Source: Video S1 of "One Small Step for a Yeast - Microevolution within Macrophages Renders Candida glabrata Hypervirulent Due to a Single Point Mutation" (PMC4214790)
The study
The authors passaged C. glabrata wild type (ATCC 2001) daily through the mouse macrophage-like cell line RAW 264.7 for over six months, obtained an evolved strain ("Evo"), and compared its interaction with host cells with that of the parental strain.

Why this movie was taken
It follows live RAW 264.7 macrophages infected with the Evo strain; a separate movie shows the parental strain. Yeasts were sonicated to break up clumps and added at a multiplicity of infection of 2:1; after 60 min of phagocytosis, excess yeasts were washed away and filming began. Single-panel phase-contrast imaging, no fluorescent markers, 37°C and 5% CO2, 630x magnification. Images were acquired every 5 min, though the file seems to show fewer time points; the printed clock (apparently h:min:s) runs from 00:00:00 to 98:00:00. Scale bar 10 µm. Red, white and numbered black (1-4) arrows are author-added annotations, at the same positions in the first and last frames.

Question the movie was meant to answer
What happens to the evolved yeasts and to the macrophages during prolonged co-incubation, and when?

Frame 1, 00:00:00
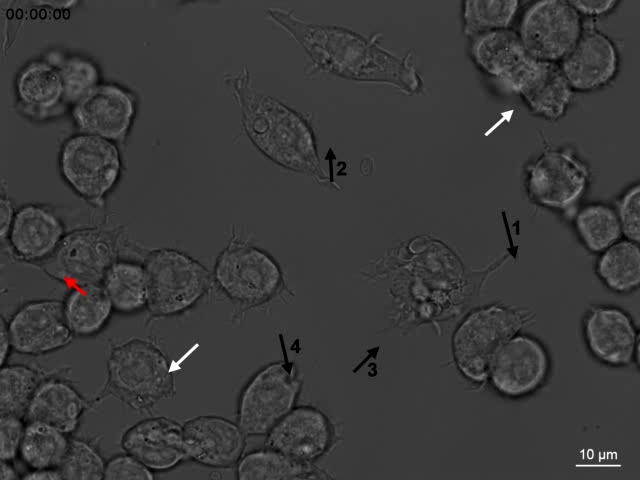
RAW 264.7 macrophages have just had an hour to engulf the evolved *Candida glabrata*, and most still look like intact, adherent phagocytes at the start of a long contest. Some are round and packed in clusters, while others are stretched into spindles or extend fine filopodia and retraction fibres, which shows that their actin cortex and adhesions are working. Macrophages normally wrap actin-driven membrane around a yeast, seal it in a phagosome and expose it to acid, hydrolases and oxidants. In other work, parental *C. glabrata* blunts phagosome maturation, survives and multiplies inside by budding, without making hyphae, and may burst its host only after days. The movie asks whether six months of selection in these cells has altered that balance.

Infection looks light and uneven. The spindle-shaped macrophage beside arrow 2 and the cell at the red arrow each hold a smooth oval body about 3–4 µm across, the size of a single yeast and probably one in a phagosome. The spread macrophage between arrows 1 and 3 contains several rounded bodies, either a heavier yeast load or host vacuoles, which phase contrast cannot separate. One small oval, probably a yeast that escaped uptake and washing, lies free near arrow 2. I see no clear filamentous growth or macrophage lysis yet.

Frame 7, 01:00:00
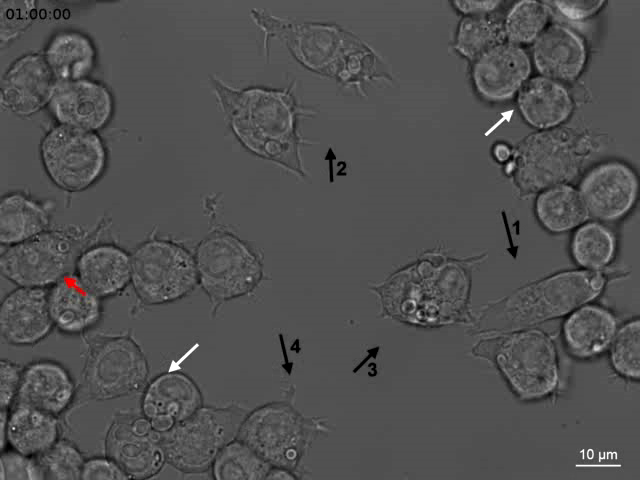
The macrophages spend this first hour moving and reshaping, so carrying yeast has not paralysed their cytoskeleton. Near arrows 1 and 3, a rounded pair breaks up and spread, elongated macrophages occupy the area by the end, which needs actin protrusion and turnover of adhesions. The heavily loaded macrophage pulls in its ragged margin and becomes more compact. Its contents now resolve into several smooth, sharply outlined bodies of yeast size, which favours yeasts over empty vacuoles, although a focus change may contribute.

Capture may still be going on. Small refractile bodies, probably yeasts, stay at the edge of the macrophage below the upper white arrow from about 30 minutes on, apparently bound but not clearly engulfed. The free oval near arrow 2 is gone by 10 minutes, by drift or uptake. By the lower white arrow, a macrophage holds a few adjoining yeast-like bodies, but touching yeasts are not proof of budding. I see no convincing multiplication, filaments or lysis yet.

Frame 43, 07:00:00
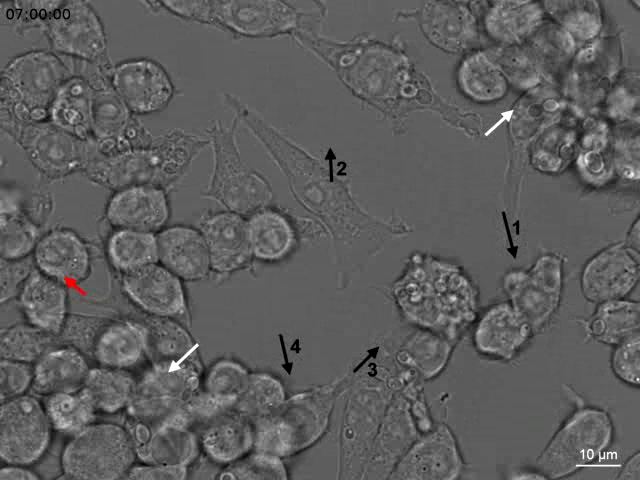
The evolved yeasts have probably started multiplying inside some macrophages. The heavily loaded cell between arrows 1 and 3 rounds up by 3 h and, by 7 h, goes from about half a dozen sharp-edged bodies to a dense, knobbly mass of them. Budding inside phagosomes is the likeliest cause, though further uptake, host vacuoles and surface blebs could add to the count. Its margin still holds, so I see no clear lysis.

Budding outside host cells is clearer, and the daughters stay attached. Joined pairs float near arrow 2 from just after 2 h, one carries a small bud at its end by 3:30, and a chain of four passes arrow 4 at 5 h. At 5:20 several joined yeasts touch a macrophage process at arrow 3, and by 7 h yeasts lie end to end within or against macrophages just below it. The hosts are probably capturing a chain that formed outside, so this row is weak evidence for budding within them.

The macrophages multiply too. The spindle cell beside arrow 2 rounds at 3 h and two adjoining cells occupy its place at 4 h, consistent with mitosis, and the field becomes more crowded.

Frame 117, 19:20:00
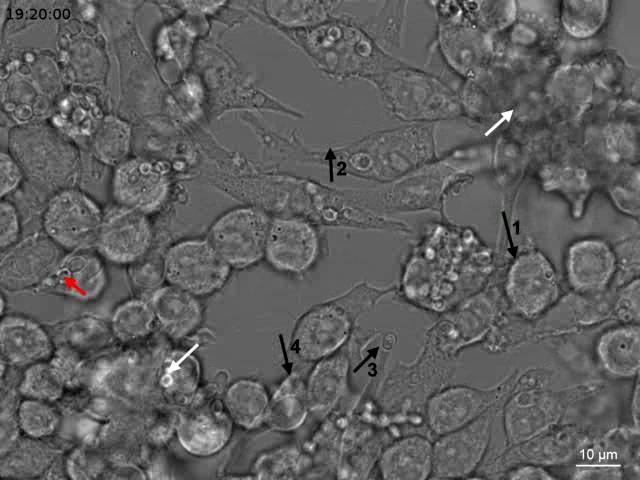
Outside the macrophages, the evolved yeasts now grow into large branched clusters, which means daughters bud but stay attached. A cluster of more than a dozen cells arrives abruptly between arrow 2 and the upper white arrow at 11 h, so it grew elsewhere and drifted in. It moves toward arrow 3 by 14 h, and the branched chain that settles below arrow 3 by 19 h is probably the same one. A cell-separation or septum defect could cause this form, but chains alone do not show which.

Inside, growth looks slower. The heavily loaded macrophage shows about a dozen crisp ovals by 15 h, some pushing its margin outward, so most of its packed contents are yeasts. Its width rises only from roughly 17 to 18 µm after 7 h and its margin holds, so intracellular budding is probably restrained. By the red arrow, one or two yeasts at 9 h become about four by 19 h, through uptake or budding. The spindle macrophage below arrow 2 holds about five yeasts at 11 h and about five at 17 h, with no clear gain.

Most macrophages still spread, move and pile into layers. Some bright, crumpled cells appear near the top from 17 h, possibly dying, but I see no clear lysis.

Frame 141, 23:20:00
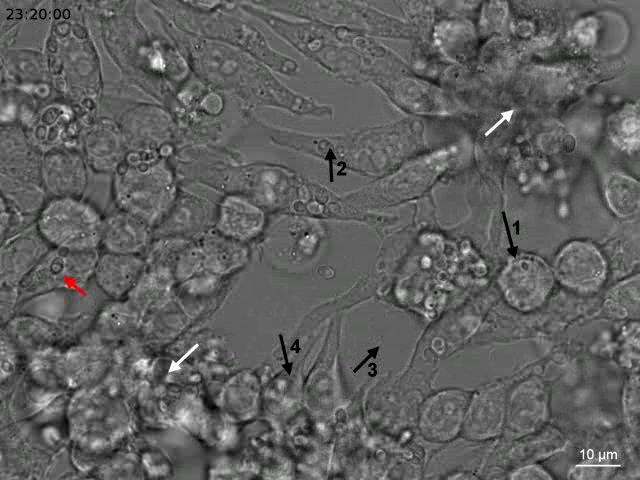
The evolved yeasts hold their ground inside living hosts and seem to gain more outside them. The spindle macrophage below arrow 2 still carries about four or five yeasts in a row while spread, no more than it held some hours earlier, because single yeasts slip in and out of focus. The row along the rounded macrophage to its left appears slightly longer, by budding, capture or focus. At the red arrow, a smaller oval lies against a yeast at 23 h, possibly a bud. Outside, chains and clumps thicken from below arrow 3 toward the lower white arrow, through continued budding with daughters attached, further settling, or both.

Two macrophage deaths are now clear, and the two cells are sisters. In the central row, a rounded cell gives way to two smaller cells at 21:20, probably by division. One is covered in blebs at 22:00 and both are by 22:10; by 22:40 one is a pale, swollen ghost around a dense core, while its sister swells at 22:30 and leaves the focal plane. This suggests apoptosis followed by membrane failure within 40 minutes. I see no obvious yeast load in either, so infection may not be the cause. The heavily loaded macrophage becomes more ragged without clearly bursting.

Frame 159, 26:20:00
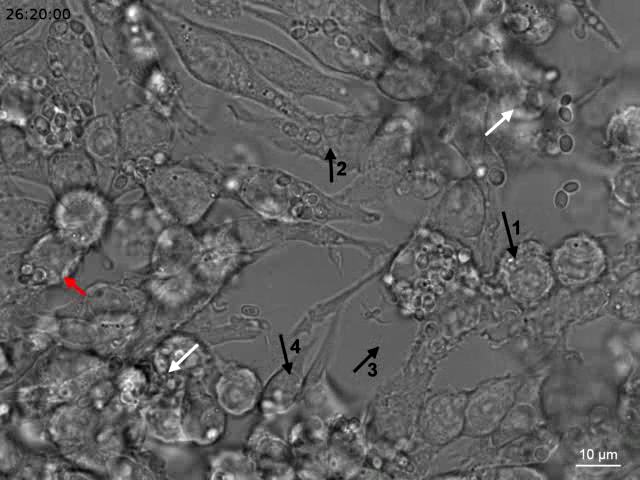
The evolved yeasts remain mostly contained, and the hosts around them keep working. In the heavily loaded macrophage, more than a dozen yeasts show crisp oval outlines, yet the host has neither swelled much nor burst, so growth inside it is restrained. Clusters in the macrophages toward the upper left also persist and may be slightly larger. At the red arrow, about four yeasts shift within their moving host with no clear gain in number.

Outside, several joined pairs of unequal ovals settle between the upper white arrow and arrow 1. Budding continues there, but these probably drifted down from nearby clumps rather than growing in place.

Another macrophage dies by the same steps as the sister cells. Beside the red-arrow host, a blebbed, crumpled mass appears at 23:40, becomes a rounded granular cell at 24:10, and is a pale balloon by 26:20. Contraction and blebbing followed by swelling fits apoptosis with later membrane failure. The earlier ghost disappears, presumably detached or cleared by a neighbour. Neither shows yeast escape, so host death here is not clearly caused by bursting.

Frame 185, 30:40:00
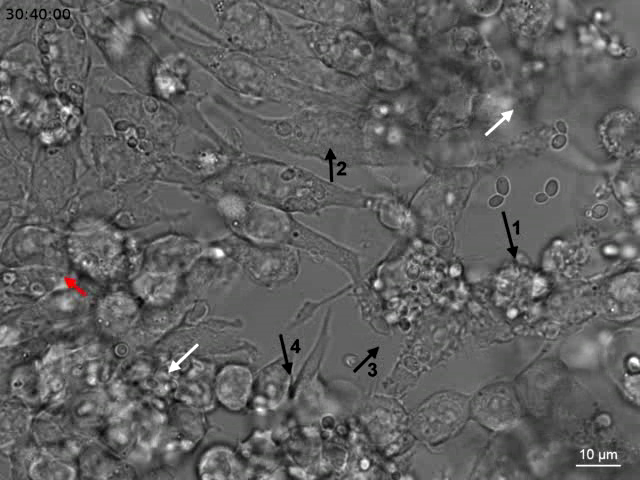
Host death now comes to the fore, and it still doesn't look driven by yeast escape. The two rounded macrophages at arrow 1 fail one after the other: the outer one turns ragged by 27:50 and is debris by 28:20, then its neighbour, still smooth at 29:00, becomes coarsely granular at 29:20 and a crumpled remnant by 30:40. Blebbing and contraction suggest apoptosis, probably with later membrane failure. Neither shows an obvious yeast load beforehand, so overcrowding or diffusible stress are alternatives to infection.

The heavily loaded macrophage still keeps its yeasts together, though its outline is more irregular. In the upper left, a macrophage packed with yeasts rounds by 28:30 and looks bright and disordered at 30:40, but its margin holds and focus could explain the change. At the red arrow, the yeasts line up and shift along their host without a convincing gain.

Outside, the free yeasts above arrow 1 still sit as joined pairs and form no larger chains. They move between views, so I can't time their budding.

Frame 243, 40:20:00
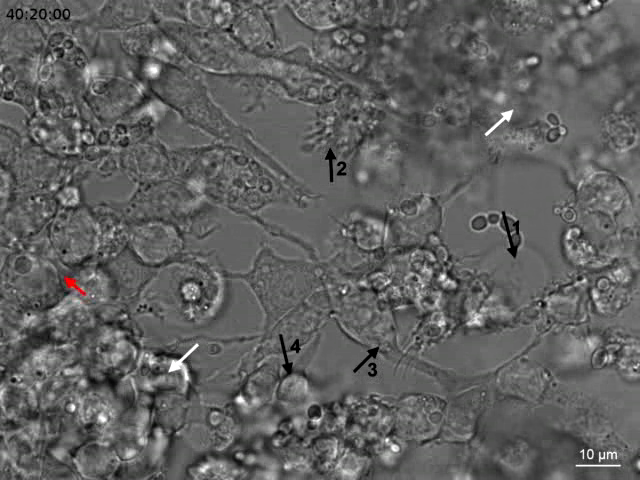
The macrophages keep dying here, and the deaths now show a common sequence: shrinkage first, membrane failure later. At arrow 1 the granular remnant puts out a smooth, pale balloon by 32:20 that fades but persists. To the right of the red-arrow group, a corpse compact at 35:30 ends as a bright core inside a wide clear swelling. This suggests apoptosis followed by secondary necrosis, though in the second case a neighbour may be engulfing the corpse. At arrow 2, a macrophage still spread at 39:30 contracts into a fringe of blebs between 40:00 and 40:20, probably starting to die.

The heavily loaded macrophage becomes smaller and disordered, and is probably failing, yet its yeasts do not scatter. The packed upper-left host keeps an intact outline, and nearby clusters look fuller, consistent with slow budding.

Free yeasts have almost stopped multiplying. Two separate pairs lie close together at 31:30 and a chain of about four cells is there by 34 h, so pairs may also stick end to end; the chain barely lengthens afterwards. A pair held beside the upper white arrow shows no bud from 30:40 to 38:40. A third cell is beside it at 39:10, already near its lasting size, so it probably drifted or swung into view. Depleted medium could slow them.

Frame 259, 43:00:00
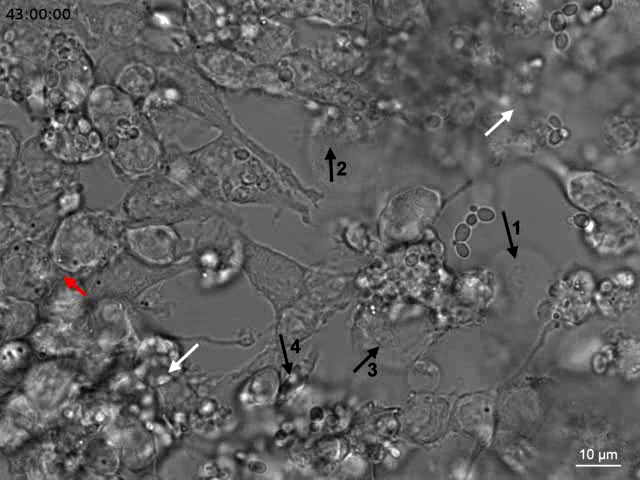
Macrophage death is now spreading through the centre of the field, and single deaths run fast. The blebbing cell at arrow 2 pushes out a broad clear balloon by 40:40 that fades over the next half hour, confirming it was dying. The macrophage at arrow 3 is smooth-edged until 41:50, heavily blebbed at 42:10, swollen at 42:20 and largely faded by 43:00. Right of arrow 1, spread cells contract into blebbed balls. Blebbing, then swelling and loss of contents, again suggests apoptosis with secondary membrane failure. Few yeasts are visible in these cells. Toxic surroundings remain as likely as direct infection, but age of the medium alone is a weak explanation, because in the movie of the parental strain most macrophages still look intact at this time.

The wide swelling near the red-arrow group collapses between 40:50 and 41:10, leaving a compact corpse. Rupture of a ballooned membrane fits better than continued engulfment by a neighbour.

The heavily loaded host still holds its yeasts in a tight mass without scatter. The free chain near arrow 1 turns and shows a small probable bud, but gains little overall. Another chain enters at the upper right, probably by drift.

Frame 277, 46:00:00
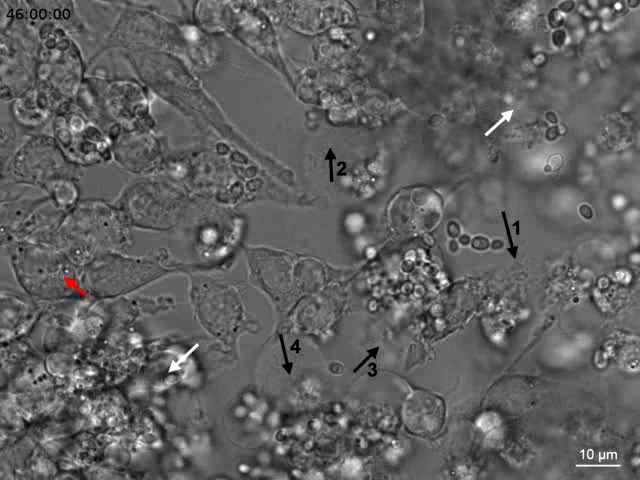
The culture has split. Macrophages in the centre and at its outer edge keep dying, while those around the red arrow stay healthy: they spread, extend processes, and by 45:00 one occupies the adjoining gap. The same medium bathes both, so general exhaustion alone does not easily explain the pattern; cell-to-cell differences or local stress probably contribute.

At arrow 4 a macrophage that had carried bright, yeast-sized bodies at its base for hours collapses just after 43:00. By 46:00 a pale membrane balloon and a tight group of about five such bodies remain, so a probably infected host has failed and its yeasts stay together. Beyond arrow 1, a macrophage with a budded yeast on its surface is still spread at 44:30, becomes a bright, out-of-focus ball at 45:00, then leaves the focal plane, probably after losing adhesion.

The heavily loaded host has probably lost its integrity. Its yeasts become looser and more sharply outlined by 46:00, with no continuous host margin around them, yet they stay clumped rather than dispersing, so attached daughters or corpse remnants may hold them together.

The free chain near arrow 1 still has about five cells, but its small bud seems to have grown to nearly full size, making a branch. That is slow budding. The macrophage below arrow 2 keeps its row of yeasts without a convincing gain.

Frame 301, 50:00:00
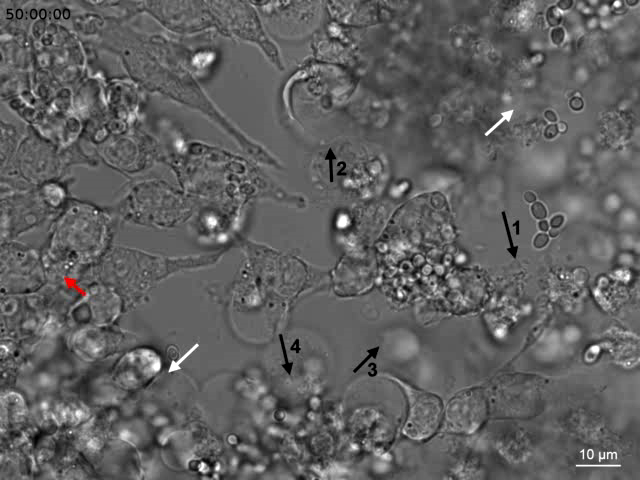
Host death and host survival continue side by side. Between the red-arrow group and arrow 4, a macrophage still spread at 46:00 rounds by 47:20, is covered in blebs at 48:00, and by 50:00 leaves only granular remains at its neighbour's edge, where a clear balloon bulges out. The debris at arrow 2 also swells into a pale sphere around a granular core. Both fit the apoptosis-then-membrane-failure sequence, and neither shows an obvious yeast load.

The packed yeast mass stays together after its host's probable collapse. The rounded macrophage beside it spreads against it and by 50:00 forms a smooth dome over its upper edge. It may be trying to engulf corpse and yeasts, which would pass the fungus on, but overlap alone doesn't prove uptake.

The free chain near arrow 1 goes from five cells to about six, slow budding with daughters still attached. The row of yeasts in the spread host below arrow 2 shows no clear gain, and that host remains extended and apparently viable.

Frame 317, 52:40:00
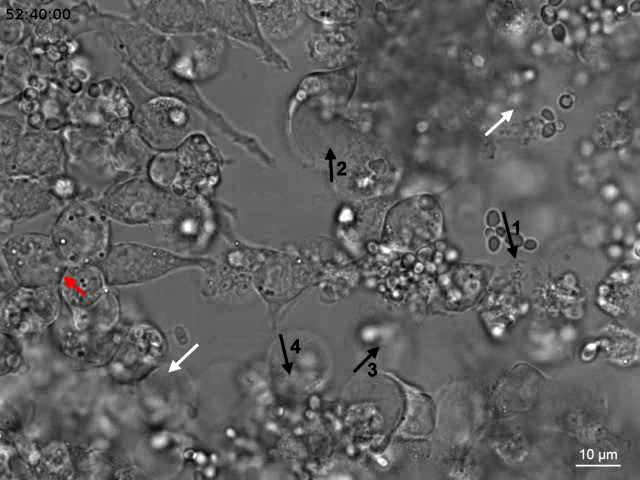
A macrophage with a visible yeast load now dies. The host below arrow 2, spread around its row of yeasts for more than a day and still spread at 51:40, is covered in blebs at 51:50. By 52:20–52:40 it is a compact ball with a large smooth lobe and its yeasts crowded to one side. Abrupt contraction and blebbing, then a membrane balloon, is the same sequence as in hosts without visible yeasts, so apoptosis with secondary membrane failure is likely. No yeasts spill out and their number had not risen, so internal pressure from growth looks unlikely as the trigger.

Deaths continue without an obvious load. Left of the packed yeast mass, a smooth macrophage roughens by 51:20 and ends as granular debris. Below arrow 3 one cell of an adjoining pair contracts into lobes at 50:40 and is a pale balloon by 51:10, again contraction before swelling. Near arrow 4 the clear balloon of the cell that had died there disappears between 51:40 and 52:10.

The dome-shaped macrophage gains little further cover over the yeast mass, weakening my engulfment idea. The free chain drifts and turns but stays near six cells. At the red arrow I see mainly small granules and can no longer confidently identify yeasts.

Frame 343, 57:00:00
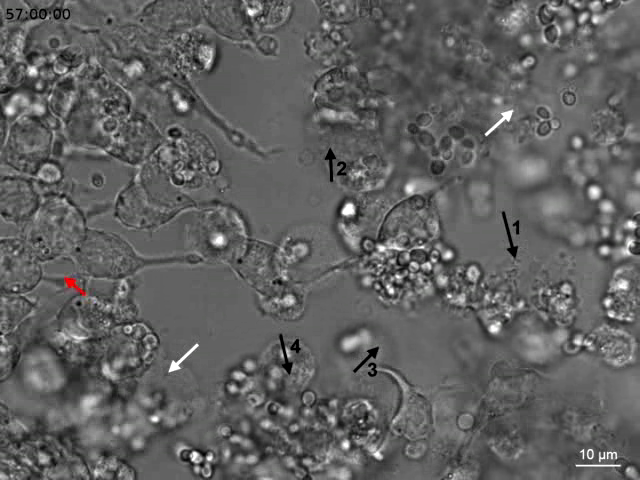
Macrophage death now reaches the group that had looked protected. Just below the red arrow, a rounded macrophage is still smooth at 54:50, roughens by 55:30 and is crumpled by 56:20. At 57:00 it is granular blebs and strands, with a gap beside its intact neighbours. That is again probably apoptosis, with no obvious yeast load.

Hosts that carry yeasts die too. The row-bearing macrophage below arrow 2 loses its balloon by 53:30 and stays as a flat, granular corpse with its handful of yeasts stuck in it, while a healthy neighbour spreads alongside. To the right of the packed yeast mass, a macrophage with a few ring-shaped, yeast-like bodies becomes granular debris by about 54:10, and at least one crisp oval remains in the wreck. Neither corpse scatters its yeasts, and the packed mass does not disperse.

Yeast load still predicts the time of death poorly. The host by the lower white arrow stays rounded and intact, with yeast-like ovals crowded at its edge, while lightly loaded cells fail.

The free yeasts leave arrow 1, and about nine gather below the upper white arrow. Chains drift and regroup here, so this is not clear evidence of rapid budding.

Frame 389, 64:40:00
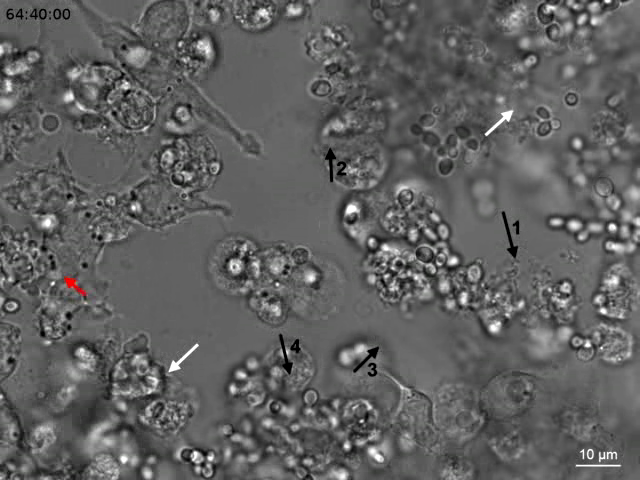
Macrophage death now overtakes hosts that had held out. The dome-shaped macrophage over the packed yeast mass collapses between 57:00 and 58:20, leaving a cluster of rounded bodies. Many are probably blebs, but some persist as sharp ovals, so yeasts were probably within or behind it. They appear too fast for budding.

To its left, the chain of macrophages stays joined by processes until about 62:50. It then detaches and retracts, ending as granular, blebbed cells beside a wide pale swelling. At the red arrow, one smooth macrophage turns knobbly between 64:20 and 64:40, while its neighbours stay spread. The yeast-bearing host at the lower white arrow crumples in the same 20 minutes, with no clear release. Loaded and apparently unloaded hosts failing together favours a shared stress, though hidden infection remains possible.

The row-bearing corpse below the upper-left spindle cell keeps its few yeasts in place, with no clear gain since its death. Outside, the group below the upper white arrow gains one or two small probable buds, while a branched chain beyond arrow 1 appears abruptly, probably by drift.

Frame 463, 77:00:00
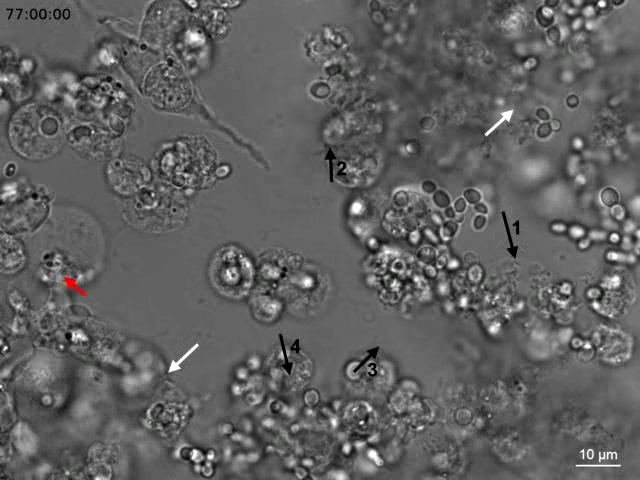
Most of the remaining macrophages now lose volume control, with necrotic swelling following contraction or blebbing. Beside the yeast-holding corpse below the upper-left spindle cell, a macrophage still spread at 70:50 contracts into a knobbly mass by 72:50, balloons by 74:10 and is a smaller granular remnant at 77:00. Ion and water entry through a failing membrane, then rupture, would explain this. At the red arrow, smooth spread macrophages are still present until about 70:50; a pale balloon with a granular core appears there by 72:50 and persists. The cells below arrow 3 become blebbed only after 75:00.

Yeast number still doesn't explain these deaths. At the far left, a host becomes a swollen sphere around a single yeast-sized body, perhaps a vacuole, that does not multiply. The packed yeast mass stays together, and the nearby free group drifts against it, still with about nine cells. Fungal growth is slow here, possibly limited by nutrients, while the spindle macrophage remains extended.

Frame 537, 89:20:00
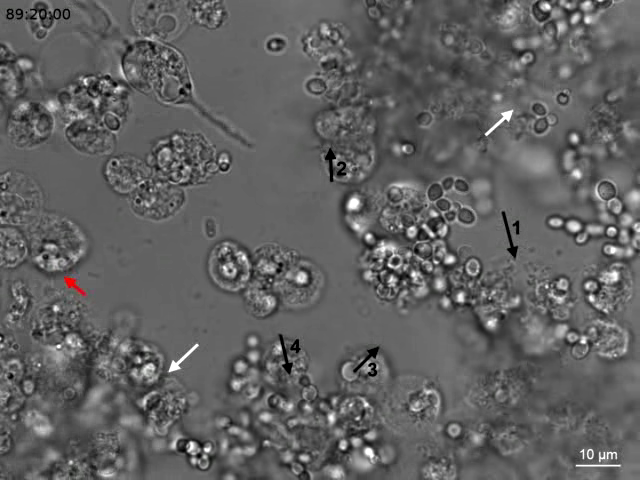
Host collapse is now nearly complete, and yeast growth has stalled too. The upper-left spindle macrophage, one of the last extended cells, still spreads at 81:10, then pulls in its body from 83:10 and is a compact, vacuolated teardrop with one remaining process at 89:20. It is losing adhesion and cortical control, probably dying, though its margin remains intact.

Elsewhere, dead cells pass through swelling and then deflate. Below the red arrow, a pale balloon rises by 79:00 and is gone by 83:10, leaving granular debris. The swollen cell at the red arrow slowly shrinks and becomes more granular, as a leaking membrane would allow. Near arrow 3, a lobed cell balloons by 79:00 and stays as a pale body around a bright core.

The three yeasts at the upper white arrow stay three for twelve hours. The packed mass hardly changes, and the free group loses members rather than gaining any. Nutrient depletion and stationary phase probably explain this, although death of the yeasts cannot be excluded.

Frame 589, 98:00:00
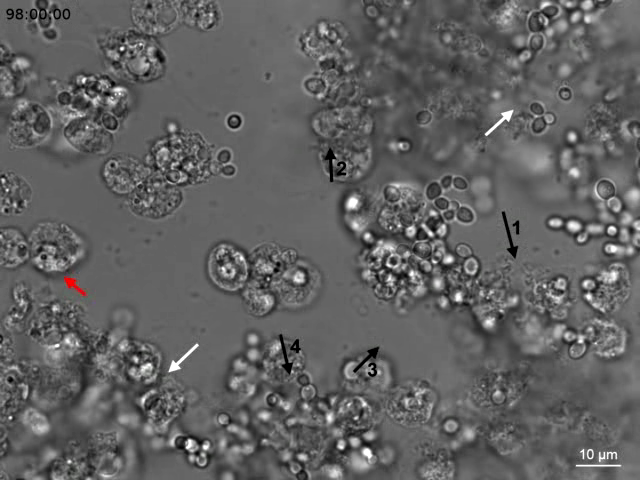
The last spread macrophage gives up its adhesion, so by 98 h almost no host in view still looks functional. The upper-left cell withdraws its remaining process by 90:50, leaving only a faint strand, then rounds by 92:10 and becomes coarse and granular around a large vacuole. Cortical contraction after loss of anchorage would explain this, and it is probably dying.

Swollen corpses keep deflating: the pale envelope right of arrow 3 is gone by 90:50, and the balloon above the red arrow shrinks to a granular remnant by 93:40, as ruptured membranes would allow.

The yeasts hardly multiply. The trio at the upper white arrow, the free group and the packed mass barely change. A yeast on the corpse below the upper-left host becomes a joined pair by 92:10, but probably swung into view, since it gains nothing afterwards. Stationary phase remains likeliest, though without a viability marker dead yeasts are possible. Chains of attached daughters persist, consistent with incomplete separation, and I see no hyphae.

